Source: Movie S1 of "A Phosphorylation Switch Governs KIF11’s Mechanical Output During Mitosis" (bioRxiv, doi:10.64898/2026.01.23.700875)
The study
The authors test what phosphorylation of KIF11 (kinesin-5) at tyrosine 211 does, using a phospho-mimetic mutant (Y211E) and a non-phosphorylatable mutant (Y211F) in purified-protein assays and in human RPE1 cells.

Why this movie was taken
Live RPE1 cells were induced with doxycycline to express siRNA-resistant, mEmerald-tagged KIF11. Overnight monastrol, a KIF11 inhibitor, arrested them in mitosis with monopolar spindles; it was washed out immediately before imaging. The grey signal is SiR-tubulin, which labels microtubules; the KIF11 tag is not shown. Six panels, left to right: KIF11 wild type, Y211E, Y211F. Top row: control siRNA, so endogenous KIF11 is present; bottom row: KIF11 siRNA, to deplete endogenous KIF11. One frame every 30 s for about 30 min; a clock starts at 0.0 (unit not printed). Scale bar 10 µm. Some panels are black in the last frame, probably because those recordings are shorter.

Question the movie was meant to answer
How do the spindles behave after the inhibitor is removed, and does this depend on the KIF11 variant or on endogenous KIF11?

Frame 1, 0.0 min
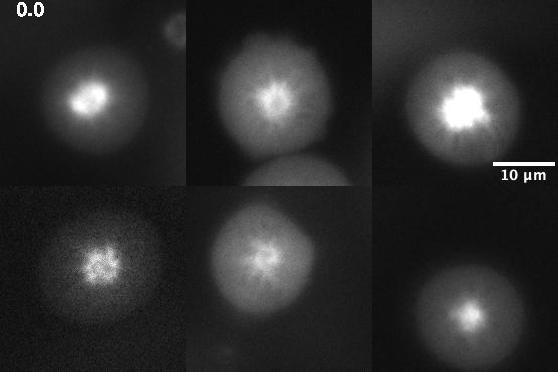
These six RPE1 cells are held in mitosis with their spindles collapsed to a single pole, because monastrol has kept KIF11 from pushing the centrosomes apart. KIF11 is a four-headed motor. Its paired motor domains at each end grip two antiparallel microtubules and walk toward both plus ends, sliding them apart and driving the poles outward. Monastrol blocks this allosterically, and inward-acting forces, such as those from minus-end-directed motors, then keep the poles together. Washout is reversible, so the movie asks whether each KIF11 variant can rebuild a bipolar spindle, with endogenous KIF11 present (top) or depleted (bottom). A variant that fails only after depletion would lack function; one that fails even beside the endogenous motor would probably be interfering with it.

The cells are rounded up, as expected in mitosis, though the two Y211E cells less smoothly: the control one bulges along one edge and the depleted one is angular. SiR-tubulin marks one compact microtubule mass near the middle of each cell, with short fibres radiating from it in several. None has two clearly separated poles. The wild-type control mass is slightly elongated with two brighter lobes, perhaps closely spaced centrosomes, but one image cannot show that separation has begun. The Y211F control aster is saturated, hiding its internal organisation, and brightness differences between panels cannot be read as differences in microtubule amount.

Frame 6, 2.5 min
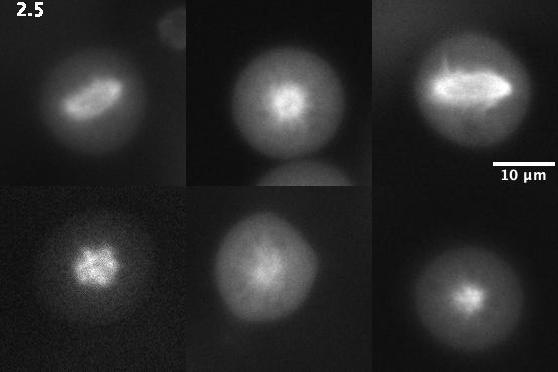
Washout has released the motor, and two control-siRNA cells are already pushing their poles apart. In the wild-type cell the microtubule mass lengthens steadily from about 7 to 10 µm, supporting the earlier guess that its two lobes were closely spaced poles. The Y211F cell stretches from a compact mass into a pointed spindle about 13 µm long, its axis turning as it extends. Their elongation, about 1.5 and 2 µm/min, is near the rate at which kinesin-5 slides antiparallel microtubules apart in vitro, so KIF11 sliding is the likely driver, though dynein pulling from the cortex could help. Endogenous KIF11 may supply some of this force.

The Y211E control cell keeps a radial aster despite its endogenous KIF11, an early hint of interference, though it may simply be slower. None of the KIF11-depleted cells is bipolar yet. The wild-type one is still a lobed mass of about the same length as at the start, so slowness in this row cannot yet be blamed on the mutations.

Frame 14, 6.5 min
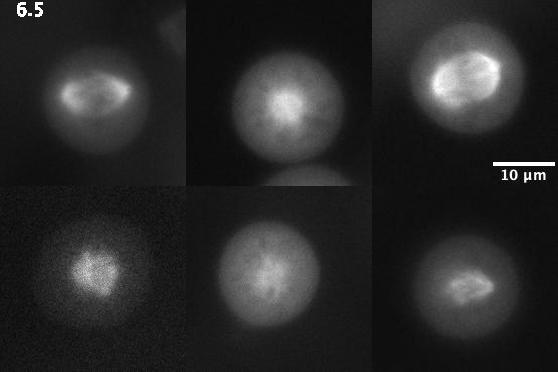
Outward sliding has given way to a near-constant spindle length in the two control-siRNA cells that were already separating. The wild-type spindle went on lengthening to about 12 µm by 4.5-5 min and now measures about 11.5 µm from end to end, with two focused poles flanking a dimmer centre. The Y211F spindle stops lengthening, broadens from a narrow spindle into a barrel, and its projected length falls from about 13 to 12 µm. Probably KIF11's push is now balanced by inward forces while fibres spread around the chromosomes, which are not labelled, though tilting of the spindle could also shorten its projection.

The depleted Y211F cell now begins to separate its poles: its compact aster draws out slightly from about 4.5 min, then quickly after 5.5 min, reaching about 8 µm with a tapered end and a dimmer core. Y211F therefore probably generates outward force itself, unless depletion is incomplete. The depleted wild-type cell remains a lobed mass, so timing varies between cells.

Both Y211E cells remain monopolar, although the depleted one has rounded up smoothly. The control one, still a radial aster, strengthens the hint of interference, but delay remains possible.

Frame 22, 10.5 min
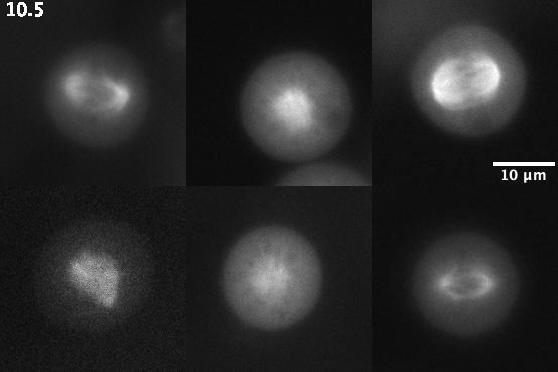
KIF11-driven pole separation is now reaching the slower, depleted cells. The depleted Y211F cell completes a small bipolar spindle, going from about 8 to 10 µm end to end, with poles flanking a dimmer centre where chromosomes probably sit. Most of that gain comes in the first minute, at about 1.3 µm/min. It elongates at about 1.5 µm/min over 5-7 min, like the wild-type control earlier, so the cell started late but then slid its microtubules at a normal speed before inward forces balanced it. The depleted wild-type mass begins to stretch from about 7.5-8 min, drawing out a tapered end and reaching roughly 9-10 µm, so wild-type KIF11 can probably also rescue, only later. Two distinct poles are not yet resolved there.

Both established control spindles hold near 11 µm while their axes swing by up to 20°, so force balance sets their length even as they reorient, probably through cortical dynein pulling on astral microtubules.

Both Y211E cells keep a single radial aster. Delay is now a weaker explanation, since every other cell has elongated. Failure beside endogenous KIF11 fits interference, perhaps by mixed tetramers or competition for microtubules, but this is one cell per condition.

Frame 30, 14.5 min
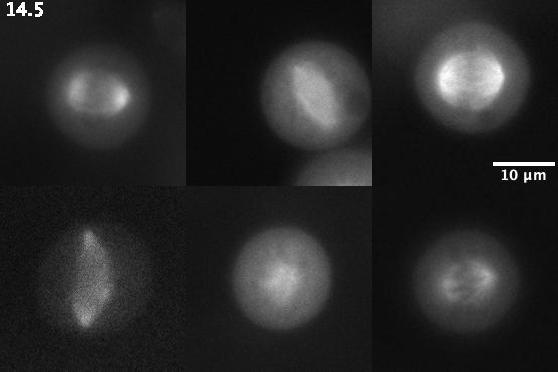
Pole separation has finally started in the Y211E control cell, so the earlier leaning toward a lasting block by interference was wrong. Its aster begins to draw out by about 11-12 min, then lengthens into a tapered spindle 11-12 µm long. After 12.5 min it gains about 1.7 µm/min, no slower than the wild-type control did, so Y211E at most delays the start without slowing the sliding that follows. Endogenous KIF11 probably supplies the force, and the depleted wild-type cell was nearly as late, so even the delay may be cell-to-cell variation.

The depleted Y211E cell remains a single aster. Together these two cells suggest that Y211E cannot readily drive separation by itself but does not prevent the endogenous motor from doing so.

The depleted wild-type cell now resolves two poles, confirming rescue. Its spindle grows at up to 2 µm/min to 15-16 µm, nearly spanning the cell, as its axis turns by about 50°. The poles part along one side of the old mass, so the spindle is curved from about 12 min, with its ends still some 4 µm from the cell edge. The wild-type control eases to about 10 µm, and both Y211F spindles keep their lengths.

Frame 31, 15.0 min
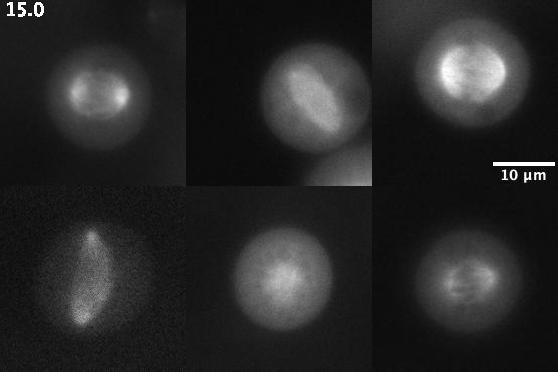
In these 30 s, KIF11-driven sliding still appears to be lengthening the Y211E control spindle, while the depleted wild-type spindle has stopped elongating. The Y211E control spindle goes from about 11.5 to 12 µm, a small step but in the same direction as before. It has no dimmer centre or sharply focused poles yet, so its fibres have probably not finished organising around the chromosomes.

The depleted wild-type spindle holds at about 15-16 µm as a crescent, with both ends now 1.5-2 µm from the cell edge. Its length may therefore be limited by the cell. The curve itself is not good evidence of compression against the cortex, because it appeared minutes earlier, while the ends were still well clear of the edge, and it is no sharper now. More probably the poles separated along one side of the original mass, with the chromosomes and their fibres left on the convex side. The cortex could still be stopping growth, or inward forces could have caught up with sliding.

The depleted Y211E cell is still a single aster, and the other three spindles keep their lengths.

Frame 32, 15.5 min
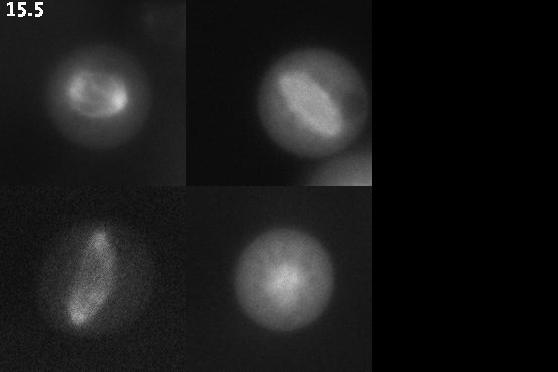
The Y211E control spindle is still being pushed apart, from about 12 to nearly 13 µm, as its axis turns slightly, while the depleted Y211E cell keeps one central aster. The same mutant therefore still gives opposite outcomes with and without endogenous KIF11, which fits the view that the endogenous motor supplies most of the sliding force, though a late start in the depleted cell is not excluded.

The depleted wild-type spindle keeps its length of about 15-16 µm and its curve while its axis turns by roughly another 10°, with the convex side turning along with the poles. The whole structure is therefore probably rotating in the cell as a unit. The wild-type control spindle holds its two poles around a dimmer centre.

Both Y211F recordings end here, so the black panels are not a cellular event. Those cells were last seen bipolar with no visible anaphase, which shows that Y211F supports spindle assembly but leaves chromosome segregation untested.

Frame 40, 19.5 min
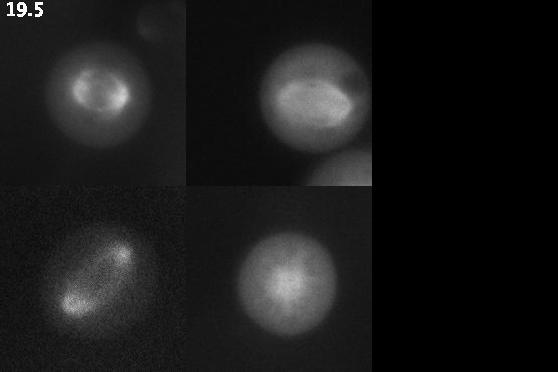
The Y211E control cell now passes from pole separation to a balance of forces. Its spindle stops lengthening at about 16 min, near 13 µm, and eases to about 12 µm while its axis turns by some 35° and its width stays near 6 µm. It has not yet broadened into a barrel as the Y211F control spindle did, so its fibres have probably not finished spreading around the chromosomes, but with endogenous KIF11 present Y211E does not prevent a stable bipolar length.

The depleted wild-type spindle shortens only slightly, its pole centres going from about 12.5 to 12 µm apart and its ends from 16 to 15 µm, with sharper poles and a dimmer middle. Its ends draw back from the cell edge by about 0.5-1 µm and its curve relaxes by about half, while the axis keeps turning, by about 27°. Retreat from the edge suggests that internal force balance, rather than the cortex, now sets its length, although tilt could contribute.

The wild-type control spindle stays bipolar without anaphase. The depleted Y211E cell still has a single radial aster, making a simple delay less likely but not excluded.

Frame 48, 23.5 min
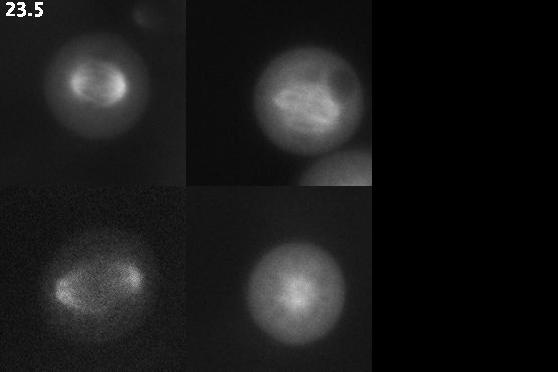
Three bipolar spindles are now settling into mature architecture rather than extending further. In the depleted wild-type cell, the poles stay about 12 µm apart while the axis turns steadily by about 35°, and the bowed spindle opens into a more symmetric barrel, with microtubules fanning from each pole around a dim centre. Wild-type KIF11 therefore supports a stable spindle as well as initial separation. Holding length through this turn favours internal force balance over the cortical limit, while cortical dynein is a probable source of the torque.

The Y211E control spindle shortens from about 12 to 11 µm, and from about 21.5 min separate lengthwise bundles show within it. These are probably kinetochore fibres forming as chromosomes attach, although a focus change could also make them clearer. Its length now resembles that of the other spindles.

The wild-type control stays bipolar without anaphase. The depleted Y211E cell keeps one radial aster, now about 12 min after the last of the other cells began elongating, which further favours Y211E being unable to drive separation alone.

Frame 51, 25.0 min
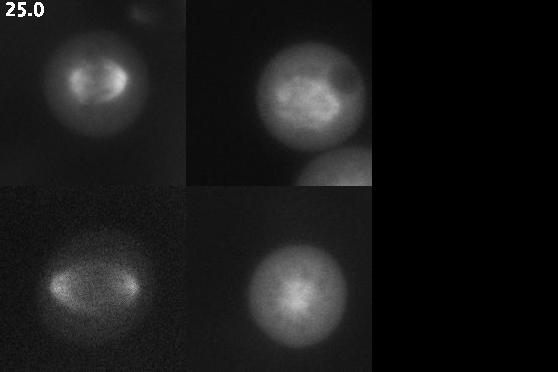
The bipolar spindles are holding their length while their internal fibres and orientation keep adjusting. In the depleted wild-type cell, the axis turns a further 10° or so with the poles still about 12 µm apart, so the earlier rotation continues without disturbing the balance between KIF11's outward push and inward forces.

In the wild-type control cell, the fibres bridging the middle fade and a dim band separates two crescent-shaped half-spindles. This probably marks chromosomes gathered into a plate seen more edge-on, because the plate excludes microtubules. Early anaphase is unlikely, because end-to-end length stays at about 9.3 µm, though a focus shift could look similar.

The Y211E control spindle broadens a little while its length stays close to 10.5 µm, but its lengthwise bundles become less distinct, so my reading of them as newly formed kinetochore fibres is less secure; tilt or focus may have contributed. Its outline is indented where it meets a round, microtubule-free body, perhaps a vacuole, so part of its irregular shape may come from that obstacle rather than from Y211E.

The depleted Y211E cell keeps its single radial aster, still showing no pole separation.

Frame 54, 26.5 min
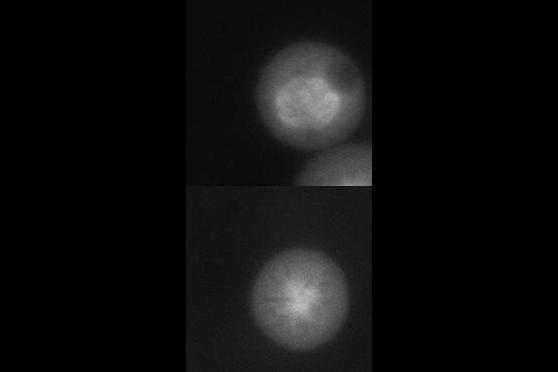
The wild-type control spindle holds a metaphase-like force balance until its recording ends after 26.0 min. The dim band between its half-spindles persists for a further minute while pole separation stays constant. This favours a chromosome plate over early anaphase, in which the poles would usually begin to move apart, though the chromosomes are unlabelled. The depleted wild-type cell was last seen at 25.0 min, bipolar and not in anaphase, so wild-type KIF11 rescues spindle assembly here but segregation is untested.

The Y211E control spindle keeps its length and broad barrel shape as its outline becomes smoother and clearer, which could reflect continued fibre rearrangement or just tilt and focus.

The depleted Y211E cell still organises microtubules around one centre. Its radial fibres look crisper by 26.5 min, probably through a focus change, but no second pole appears. The aster is thus still organised; what seems to be missing is outward sliding, consistent with Y211E being unable to supply it alone.

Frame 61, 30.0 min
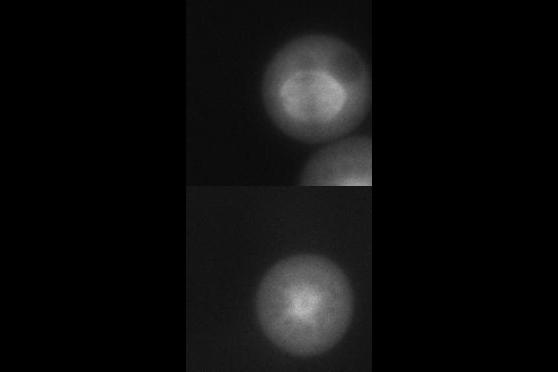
The Y211E control spindle is now refining a steady-state bipolar structure, probably as its chromosomes gather between the poles. Pole-to-pole length stays near 11 µm while the irregular barrel becomes more symmetric, narrows from about 7 to 6 µm, and its ends taper. From about 28.5 min a faint dim band crosses its middle and persists to the end, resembling the probable chromosome plate in the wild-type control, though focus may contribute. There is no anaphase. With endogenous KIF11 present, Y211E therefore allows a late-starting but normal-looking spindle.

The depleted Y211E cell remains monopolar throughout. Its aster stays centred and its size does not change, and no second pole emerges about 18 min after the last of the other cells began elongating. Delay is now less likely than insufficient outward sliding. This fits Y211E, and by inference phosphorylation at Y211, impairing KIF11's force production, whereas Y211F supported bipolarity after depletion. One cell per condition, with unseen KIF11 levels, cannot establish that alone.

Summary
KIF11 slides antiparallel microtubules apart and so pushes the spindle poles outward. Monastrol had blocked this, and all six cells began with a single microtubule mass. After washout, the wild-type and Y211F control-siRNA cells elongated by 2.5 min and were bipolar by 6.5 min. The depleted Y211F cell began at about 4.5-5.5 min and was bipolar by 10.5 min. The depleted wild-type cell began at about 7.5-8 min and had two poles by 14.5 min. The Y211E control cell kept an aster until about 11-12 min, then lengthened to about 13 µm. The depleted Y211E cell was still monopolar at 30.0 min.

All three control-siRNA spindles grew long and narrow, then shortened and broadened, probably as inward forces came to balance sliding and fibres arranged around the chromosomes. Dim midzones late in both the wild-type and Y211E control spindles probably mark chromosome plates. No cell visibly entered anaphase, and the recordings end at different times, Y211F first, after 15.0 min.

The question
After washout, spindles become bipolar in every condition except Y211E with endogenous KIF11 depleted. Wild type and Y211F support bipolarity after depletion (14.5 and 10.5 min), whereas the depleted Y211E cell keeps one aster to 30.0 min. Y211E beside endogenous KIF11 becomes bipolar, though late (14.5 to 30.0 min), so it does not permanently block the endogenous motor. The outcome therefore depends on both variant and endogenous KIF11, fitting loss of function in Y211E. The movie answers partly: the contrast is clear, but there is one cell per condition, KIF11 levels are unseen, and Y211E only mimics phosphorylation. Caution is also needed for Y211F: in the same study's photobleaching movie (Movie S2), the depleted Y211F cell shows one central ring of tagged motor, either a monopole or a spindle seen end-on.

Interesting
1. Three spindles overshoot, then shorten: Y211F control from 13 to 11-12 µm, Y211E control from 13 to 11, wild-type control from 12 to 9.5. The depleted wild-type spindle shortens only from about 16 to 15. Chromosome attachment may add inward force and set length. I am moderately sure of the shortening, less of its cause, because tilt shortens projections. Three-dimensional imaging with labelled poles and chromosomes, with and without NUF2 depletion, would test this.

2. Onset varies from under 1 to about 12 min, yet once started all five spindles elongate at a similar top speed, 1.5-2 µm/min, including the Y211E control. What differs may be a threshold for starting, such as enough antiparallel overlap or active motor, rather than sliding speed. Speeds are measured; the threshold is a guess, since drug clearance could vary. Onset and speed in many cells, plotted against KIF11 level and initial centrosome spacing, would test it.

3. The depleted wild-type spindle turns by about 85° between 14.5 and 25.0 min while its poles stay 12-12.5 µm apart, and its curved side turns with it, suggesting that orientation and length are controlled separately. I am fairly sure of the turn, but cortical dynein is a guess and the whole cell might rotate; depleting LGN or NuMA, with the cell surface tracked, would test it.

